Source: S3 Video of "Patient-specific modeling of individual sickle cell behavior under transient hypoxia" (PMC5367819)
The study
The authors combine microfluidic experiments with particle-based computer simulations to study how single red blood cells from people with sickle cell disease move through capillary-sized channels when oxygen is lowered and restored.

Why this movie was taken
It is an experimental recording, not a simulation, made to follow individual sickle red blood cells. Blood cells from patients flow through a PDMS microchannel at 37°C. Rows of periodic obstacles form gaps called microgates, each 15 µm long, 4 µm wide and 5 µm high. In the assay, oxygen falls from 20% to below 5% within 15 s and is then held at 2%. It is a single panel; no fluorescent marker is described, and the meaning of the purple colour is not stated. According to the caption, a red arrow marks one cell (Sickle 1) and a yellow arrow another (Sickle 3). The patient, hydroxyurea treatment, cell density fraction, flow direction, frame interval and oxygen level at each frame are not stated for this movie.

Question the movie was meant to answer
How do individual sickle red blood cells move and orient in the channel, and what happens when they meet the microgates?

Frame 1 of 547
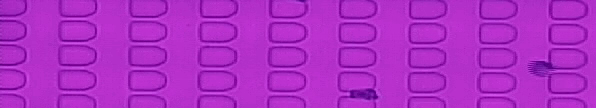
Sickle red blood cells are being pushed through an artificial capillary bed, where each must fit through gaps 4 µm wide and 5 µm high, narrower than a resting red cell's usual diameter of about 8 µm. A healthy red cell does this by folding its flexible membrane around fluid haemoglobin. Sickle haemoglobin carries a β-globin mutation that lets its deoxygenated form polymerise into stiff fibres. In other work these fibres distort and stiffen the cell, and they melt when oxygen returns. The assay asks how a cell's shape, stiffness and orientation decide whether it slips through a gate or lodges there.

Here the bed is almost empty and most gates are open, so any slowing would probably reflect individual cells meeting the walls rather than crowding. One dark cell, probably dark because haemoglobin absorbs light, lies lengthwise in a microgate, drawn out along its axis to roughly 11 µm. A second sits at the mouth of a gate in the last column; its comb-like edge is an interlacing effect that suggests it is moving quickly. A third is only partly in view. One frame cannot show whether the first cell is passing or stuck, nor whether its haemoglobin has polymerised.

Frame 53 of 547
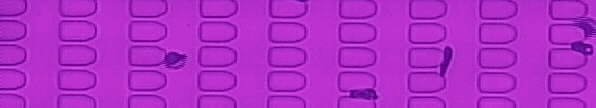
The cells separate by how readily they deform and by how they meet the gates. One compact cell clears most columns in eight to ten frames. Once it lands broadside on an obstacle's rounded face, drapes over it like a crescent and slides off into the gate, which costs about four extra frames, so it is still pliable. Flow therefore meets the obstacles' rounded ends first, and the earlier note's cell "at the mouth of a gate" was actually leaving it.

The cell lying lengthwise in its gate has not moved, so it is lodged. A second, rod-like cell, roughly 12 µm long, slips through upstream gates, then strikes an obstacle's rounded face, turns crosswise within about six frames and stays there. Its leading end first hooks over one shoulder of the obstacle and its body curves around the face. Then that end backs out, the other end swings toward the adjacent gate, and the cell settles without entering. It bends but does not fold, which suggests a stiffened cell, probably from polymerised haemoglobin, although oxygen is unknown. It is narrow enough to pass end-on, so orientation seems to hold it up.

A third cell has wedged its tapered front in an upstream gate, its broader rear outside. Another approaches the neighbouring gate.

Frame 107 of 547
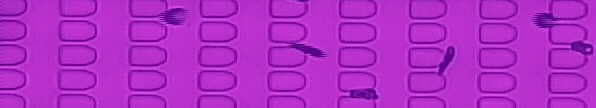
Deformable and rigid cells now pass the same gates by different means, while the trapped cells keep their places. The compact cell that was nearing the upstream gates crosses about one column every nine frames. It tapers its front into successive gates while its broad rear trails, so it must deform at each row, and its pace barely falls. Another cell leaving the most upstream visible column shows the reverse, rounding up in front while its tail is still in the gate.

One slender cell travels about 1.5 times faster. It tilts between columns, leads with one end, lines up along a gate and slips past the crosswise cell. Being narrow, it probably needs little squeezing, which supports the idea that orientation, not stiffness alone, decides passage. Just as it clears the crosswise cell's upper end, that end swings upstream within about two frames, probably nudged by contact or disturbed flow, but the cell remains caught.

The lengthwise cell and the wedged upstream cell stay put, yet open neighbouring gates keep carrying traffic.

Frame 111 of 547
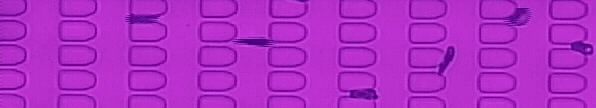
The flexible cells are repeatedly squeezed and released, and shape recovery keeps pace with the flow. The compact cell leaving the most upstream gate pulls its tail free, rounds up to about 7–8 µm across within one or two frames, then tapers its front into the next gate by the end of the interval. That quick recovery suggests an elastic membrane skeleton around still largely fluid haemoglobin, though oxygen is unknown. Its paler rear may be a thinner or dished region.

Two other cells show that squeezing does not brake passage within the gate itself. The downstream compact cell narrows to the gate's width yet moves about 1.5 times faster inside than on its approach, and the slender cell swings from tilted to aligned and roughly doubles its speed. Both fit fluid converging into a constriction and carrying the cells with it. The slender cell is still nearly twice as fast inside its gate, probably because the compact cell fills more of the gap and drags more on the walls, while the slender one fits without squeezing.

The three trapped cells do not move, so the crosswise cell's new tilt persists.

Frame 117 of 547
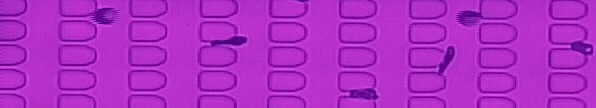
A slender cell that was slipping through gates is now arrested, so passing one row does not guarantee passing the next. It leaves its gate, tilts as its front meets the next column, then swings into line with the gate. About 10 µm of its thin front enters before it stops, holding still for the last three frames with its broader rear at the mouth against an obstacle's rounded shoulder. The earlier idea that it fits without squeezing is too simple: its bulbous end probably cannot deform enough or was steered off-centre. Stiff polymerised haemoglobin could explain this, but three frames cannot show lasting capture.

The compact cells still pass. The downstream one swells at its front while its trailing margins remain along the gate walls, then springs back to about 8 µm with a paler, dished rear, resembling the parachute shape red cells adopt in capillaries. The other stretches through a gate and widens as it exits. The three earlier trapped cells stay fixed.

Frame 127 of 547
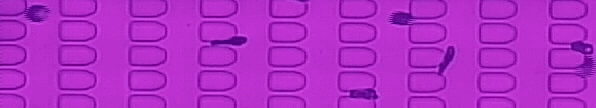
The slender cell that stopped in the earlier interval is now convincingly lodged, holding its thin front in the gate and its bulbous rear at the mouth for ten more frames. Flow alone has not forced the rear through, consistent with a locally stiff or bulky cell body, perhaps from polymerised haemoglobin, although wall adhesion could also hold it.

The two compact cells each clear another row in about ten frames. Each funnels into its gate, stretches to nearly fill the gate's length, then swells at the front while the rear is still confined. The downstream one draws in its forked tail and becomes a rounded crescent with a paler rear, repeating the parachute-like recovery. Neither pauses in its gate; both move fastest there and lose their speed in the wider space between columns, as the surrounding fluid should.

Another cell arrives beside the wedged upstream cell, facing an obstacle next to an open gate; whether it passes is not yet visible. The older trapped cells stay fixed.

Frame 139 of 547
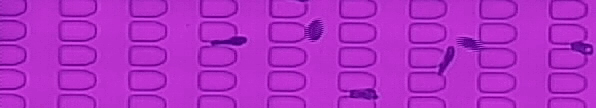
The network reroutes flow around a lodged cell, carrying the newcomer past the wedged upstream cell: it slips through the open gate beside it, tilts, then crosses sideways into the next column's gate directly downstream of the blocked one. Plasma from open gates probably spreads into that sheltered lane and carries the cell along. The newcomer stays spindle-like between columns, lines up before its second gate and covers a column in about eight frames, slightly faster than the compact cells, so its slender outline again suits quick passage. It now nears the crosswise cell.

The mid-field compact cell fills its gate lengthwise, bulges as its tail clears, then becomes an oval about 9 µm long that turns crosswise and slows before an obstacle's rounded face. Its recovery still argues against extensive polymerisation, but like the first compact cell earlier it meets an obstacle broadside, so pliability does not spare a cell that encounter. Whether it slides off is not yet visible.

The other compact cell leaves through the last column; the four trapped cells stay fixed.

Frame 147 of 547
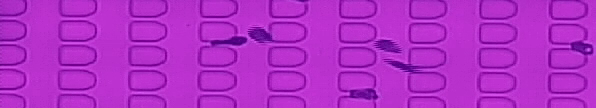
The crosswise cell escapes, which shows that its long arrest was a matter of orientation and not a permanent block. As the newcomer passes its upper end and fills the gate above, the cell's upper end swings upstream. Its lower end turns into the gate below, and within about four frames the whole cell lines up and shoots through. Contact probably tipped it, or the newcomer briefly plugged the upper gate and sent more flow into the lower one; the frames cannot separate these. The cell curves slightly while turning, so it is probably stiff but not wholly rigid.

The pliable oval solves the same problem without help. It slides one side off the obstacle's face, bends around the rounded shoulder, stretches along the gate and thickens again on leaving, which again argues against extensive haemoglobin polymerisation. It now lies close to the lodged slender cell's bulbous rear; whether they touch is unclear. The other three trapped cells stay fixed.

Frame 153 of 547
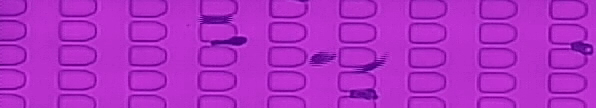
The lodged slender cell diverts flow instead of capturing its neighbour. The pliable oval slides past the lodged cell's bulbous rear, enters the next open gate, and stretches from a rounded body to nearly the gate's full 15 µm length within about three frames. Its trailing margins hang back at the walls, again pointing to largely fluid haemoglobin. The slender cell does not shift, so the passing flow does not free it.

The escaped rod-like cell meets another obstacle broadside but is held only a frame or so. It swings fully crosswise, then its former rear end turns into the gate below and leads, and its body curves around the shoulder, as it did at its first obstacle. Crosswise contact alone is therefore not enough to trap it. Its long arrest before was probably a balance of flow on both ends, broken here perhaps because the newcomer occupied the gate above as the rod turned.

The newcomer slows and tilts after its gate, facing an obstacle. The other trapped cells stay fixed.

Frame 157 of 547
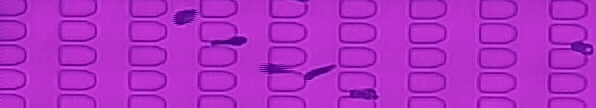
The leading cell's occupancy of a gate probably steers the one behind it, so two cells in single file do not fare alike. The newcomer that had slowed slides off the obstacle, funnels into the gate below and speeds up as it lines up, nearly filling the gate's width. The rod-like cell shoots through the previous gate and closes to almost touching its rear, but as the newcomer fills the gate, the rod's front swings aside. The rod slows sharply and ends tilted, its tip against the next obstacle's face. Reduced flow through the occupied gate would explain this, as suggested for its earlier release, but the spreading flow beyond its own gate could also have tilted it. Whether it lodges is not yet visible.

The pliable oval slips out of its gate, slows as the passage widens, and shortens from about 13 to 10 µm while broadening, another quick recovery. The lodged slender cell and the two older trapped cells stay fixed.

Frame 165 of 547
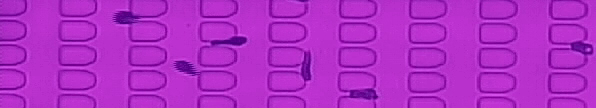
The rod-like cell is caught crosswise again, this time across the mouth of the gate the newcomer has just vacated. The newcomer is clear of that gate within about three frames, yet the rod keeps turning. Its leading tip stays against the lower obstacle while its free end swings downstream until the body bridges both obstacles, then barely moves for the last three or four frames. Reduced flow through an occupied gate therefore cannot explain the whole capture. More likely, drag on the free end turned the cell about its braced tip until the two ends were nearly balanced. It stays nearly straight instead of folding into the gate, probably because polymerised haemoglobin stiffens it.

The newcomer tilts, realigns and threads the gate below the lodged slender cell, covering a column in about six or seven frames. The pliable oval funnels in, stretches nearly the gate's length and rounds up on leaving, still at about nine frames per column. The lodged slender cell and two older trapped cells stay fixed.

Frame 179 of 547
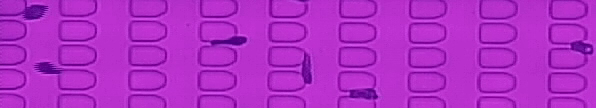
The two free cells pass at different speeds, and the slender one is winning. The newcomer has closed most of its lag on the pliable oval, covering a column in about seven frames against nine to ten. Both tilt or broaden and slow between columns, then roughly double their speed in each gate, as bodies carried by converging flow should. The oval is slower in both places, so its lag is not only a cost of squeezing. Its broad body probably also drags on the roof and floor, which are only 5 µm apart. It stretches from about 9–10 to 14 µm to fit, then shortens and broadens within about three to five frames of leaving, which again argues against extensive haemoglobin polymerisation.

The crosswise rod stays caught but slips about 1 µm along the obstacle faces, becoming more centred over the gate. As it settles, its upper half becomes narrower and paler while its lower half stays dense, perhaps because the cell rolls on its axis or haemoglobin shifts within it. It barely bends inward, so flow probably presses almost equally on both halves and cannot turn an end into the gap. Centring would deepen the trap, though friction or adhesion could help. The other trapped cells do not move.

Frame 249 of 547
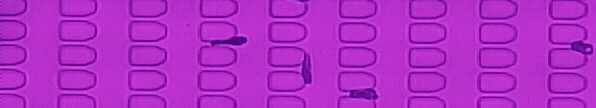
The four main trapped cells have settled into stable holds. None shows clear movement or a change of shape over 70 frames, and the crosswise rod's small slip has stopped, so it stays bridged across its gate. Drag on its two halves is probably nearly balanced, with friction or adhesion possibly helping. These holds are not due to a loss of flow, because the last visible traveller still moves at a compact cell's pace. That cell, probably the one glimpsed earlier at the lower edge, leaves a lower gate compact and widened. About 12 frames and a little over one column later, it is longer and tilted, nosing into another gate, then gone from view, as expected for a pliable cell.

The newcomer and pliable oval have also gone, so the bed is empty of traffic. Steady drag alone does not free these cells on this timescale, which fits the idea that passing neighbours could have helped the rod's earlier escape, but does not prove it. Nothing visible indicates polymers forming or melting.

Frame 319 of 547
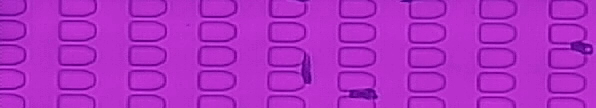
The slender cell frees itself after about 165 frames, so its bulbous rear was a delay and not a permanent plug. It holds still through frame 281. Over the next two frames the rear slips off the upper obstacle's shoulder and seats in the gate, advancing the cell about 3 µm. It then hesitates for roughly ten frames, its rear rocking down and back while it edges forward, before it speeds out from about frame 293. Afterward it crosses more than a column and a half in 11 frames, tilting between columns and lining up in each gate. This two-step release suggests the rear was braced off-centre, first on the shoulder and then between the gate walls, and passed two friction, adhesion or deformation thresholds.

No passing cell is seen beside it beforehand, and the rounded newcomer upstream appears only after release has begun. Steady flow can therefore free a cell, given time. Softening as haemoglobin polymers melt is possible, but oxygen is unknown. The three other trapped cells do not move, which favours a local cause over a channel-wide surge.

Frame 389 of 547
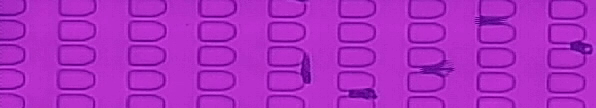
Pliable cells keep threading the bed around three cells that stay lodged, so the difference lies in cell mechanics and capture geometry, not in any visible fall in flow. An arriving cell runs up against the rear of the wedged upstream cell, slides around it from one side to the other over about eight frames, and is caught mid-bend at frame 377, curved like a crescent over an obstacle's rounded end with its upper part reaching the open gate. By frame 389 it lies stretched to roughly 13 µm in a gate of the next column. Drag into the open gate probably drew it across, because the blocked gate carries little flow.

A second traveller, a tilted oval between columns, soon has its front deep in a gate and a forked rear trailing at the mouth. Both cover a column in about nine to ten frames, and such bending argues against extensive haemoglobin polymerisation in them.

An earlier traveller rounds up between columns before leaving view. The wedged, crosswise and lengthwise cells keep their place, and even direct contact with the arriving cell does not dislodge the wedged one.

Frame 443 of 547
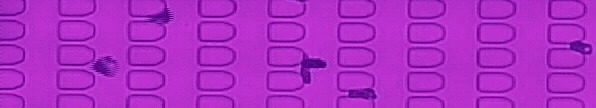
A sickled cell that is already trapped now becomes an obstacle to another cell. One newcomer squeezes past the wedged upstream cell, turns crosswise briefly before the next column, then lines up and threads four columns in succession at about seven to nine frames each. On leaving the fourth gate it drifts sideways and by about frame 440 has run end-on into the crosswise rod, making a T. It barely moves along the flow over the next few frames, though this cannot show lasting capture. The spreading flow between columns probably carried it off the open lane, and it neither folds nor slides aside, which suggests stiffness. Similar pile-ups are thought to extend blockage in sickle vessels.

The two pliable cells contrast with it, but they are slowing. Each rounds up to a broad body between rows, then narrows again, yet their pace lengthens from about ten frames per column to 12–13. One spends more frames inside its gates than before, as gradual stiffening or stronger wall friction would cause; a weaker flow in the downstream columns could also contribute. It slips past the rod's lower end without shifting it, so a passing neighbour does not reliably free the rod. The wedged and lengthwise cells stay fixed.

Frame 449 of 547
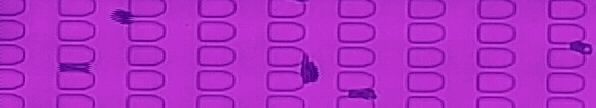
The newcomer that struck the crosswise rod end-on is now swung round by the flow until it lies alongside it, turning the T into a two-cell stack across the gate. Its front stays close to the rod's upper half while its free upstream end sweeps downward through most of a right angle in six frames, slowly at first and then faster. Probably flow diverted around the blocked gate toward open neighbours drags that end, and the turn speeds up as the cell lies more broadside. The cell appears to arch as it closes against the rod, so the earlier suggestion that it was stiff enough not to fold aside was too strong. The rod stays bridged, despite the added push. Whether the cells adhere, or the newcomer can slide off, is not yet visible.

The two pliable cells keep passing: one funnels in and stretches to about 13 µm along its gate, while the other broadens as it leaves. The wedged and lengthwise cells stay fixed.

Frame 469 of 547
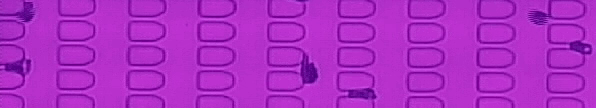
A pliable cell now appears to stall, after losing speed over several rows. The lower compact cell takes about seven frames to get through its gate, nearly twice its time upstream, then spreads into a parachute-like shape with a paler, dished rear. It feeds its front into the last column's gate by frame 462, creeping at less than half its earlier pace between columns, but barely advances between frames 466 and 469. Its rear rim flares across the mouth, probably braced on both obstacle shoulders, with a pale band between rim and body. Slowing that is greatest inside the gate suggests the cell is becoming harder to deform, perhaps as haemoglobin polymerises. Weaker local flow is an alternative, and a few frames cannot show lasting capture.

The other compact cell, also slower than before at about 13 frames per column, stretches through its gate, broadens within about three frames, then bends around an obstacle's shoulder toward the next opening. A newcomer shoots through the gate beside the wedged cell and widens on leaving, without freeing it.

The two-cell stack holds its arrangement from about frame 452, so the second cell is now retained too; adhesion or flow pressing it on the rod could explain this. The lengthwise cell stays fixed.

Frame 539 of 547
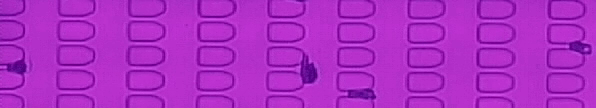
The pliable cell stalled at the last column is now convincingly retained, so a cell that has passed many gates can still be captured. It stays at its gate for 70 frames, but it does change slowly. Mainly between about frames 480 and 515, its flared rear rim draws in and pales until only a faint edge remains. Over the same time its front backs out of the gate by about 1 µm and its dark body fills out toward the mouth, so it retreats slightly instead of being forced in. Haemoglobin has probably drained from the rear margin into the body as the membrane yields or folds. Slow stiffening by polymerising haemoglobin could also help hold the cell, but oxygen is unknown, and a tilt out of focus could exaggerate the fading.

The newcomer from beside the wedged cell probably continues along the upper edge at about nine to eleven frames per column. It threads a gate above the two-cell stack by frame 504, leaves view, and shows again as a sliver at the edge farther downstream until about frame 536, by then at about 12 frames per column. Its passage, and the flow it demonstrates, dislodges nothing: the stack, wedged and lengthwise cells keep their places.

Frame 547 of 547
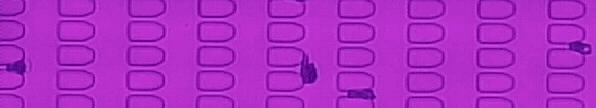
The captured cells hold to the end of the movie. The wedged cell, the two-cell stack, the lengthwise cell and the cell retained at the last column show no clear movement or change of shape over these eight frames. The last cell's rear rim is already reduced to a faint edge and is no longer drawing in measurably. Flow has probably not stopped, because a sliver of what may be a cell moves downstream along the upper edge near the downstream gates for a few frames. Its position and timing fit the traveller seen earlier at that edge, though it is too little in view to be sure.

Retention therefore looks like a local balance of drag, wall contact and cell stiffness. Across the movie, rigid-looking cells usually pass when aligned end-on, although a broad rear can still lodge an aligned cell, and they can lodge when crosswise. Pliable cells usually fold through but can still be caught, here after slowing over several rows. Two earlier escapes show that such holds can be reversible. Polymerised haemoglobin probably contributes, but without oxygen readings this movie cannot show it.

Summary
Flow drives sickle red cells through 4 µm gates, and each cell's fate depends on its stiffness, shape and angle of approach. Pliable cells funnel in, stretch to about 13–14 µm, then round up within a few frames. They clear a column in about nine to ten frames, or about 11–13 when they land on an obstacle's face. This argues against extensive haemoglobin polymerisation in them. Slender cells swing into line and often pass faster, at about six to eight frames. All free cells tracked closely move fastest inside the gates.

One cell is lodged lengthwise from frame 1, and another wedges upstream by frame 44. A rod-like cell turns crosswise at about frame 24, escapes around frames 142–146, and is recaptured by about frame 162. A slender cell stops at frame 115 and frees itself in two steps, at frames 282 and 293. A newcomer strikes the crosswise rod by about frame 440 and stacks against it by about frame 452. Late in the movie the compact cells slow to about 12–15 frames per column in the downstream half, and one stalls at the last column from about frame 466. Five cells at four sites are still held at frame 547, besides a fixed object only partly in view at the upper edge, while open neighbouring gates carried other cells past them. Frame interval and oxygen level are unknown.

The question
The movie answers this partly. It clearly shows what cells do at the gates: pliable cells deform and recover (frames 107–127, 179), elongated cells pass when aligned end-on (107, 147) unless a broad rear lodges (115–281), and a cell lying crosswise can lodge (24–142, 162–547) or slip off within a frame or so (151). Between columns, cells tilt, drift sideways and realign, so orientation is reset before each gate. Capture can be reversible (142–146, 282–296), and pliable cells can also be retained (466–547). In a published account of a device with gates of this size, dense, rigid cells were blocked under transient hypoxia while more deformable ones changed direction and moved on [PMC7982466], which fits these contrasts.

It does not show why the cells differ. Stiffness is inferred from shape and transit time, and neither oxygen nor polymerised haemoglobin can be read from the frames. The arrows named in the caption do not appear in the frames, so I cannot say which cells are Sickle 1 and Sickle 3. The rod's temporary arrest followed by a lasting one resembles what the captions of the companion movies describe for single sickle cells, but that does not identify it.

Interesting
1. A passing neighbour may free a trapped cell. The rod escaped as another cell filled the gate above (139–147), through contact or redirected flow, and an earlier passing cell had tilted it (97–99). Confidence is low: the escape happened once, and later passages freed nothing. Test by sending beads or cells past captured rods with flow tracking.

2. A captured cell can recruit another. The newcomer hit the rod, rotated and stayed alongside it (440–547). A companion recording of a stiff sickle cell also shows cells stopping against trapped ones, so this is not unique. It may be an early step in blockage growth. Retention is clear, but adhesion is uncertain, because flow could simply press the cells together. Test by reversing flow or blocking adhesion molecules.

3. A pliable cell may stiffen as it travels. The cell that stalled at frame 466 first spent about four frames inside each gate, then nearly six, then seven, while early cells in the same columns took about four. Its rear rim then faded and its body backed out by about 1 µm (480–515). Haemoglobin polymerising during transit would fit, but other compact cells also slowed in the downstream half late on, so weaker local flow cannot be excluded. I am fairly sure of the slowing, but not of its cause. Test with oxygen-logged, haemoglobin-absorption imaging and tracer beads that report flow.

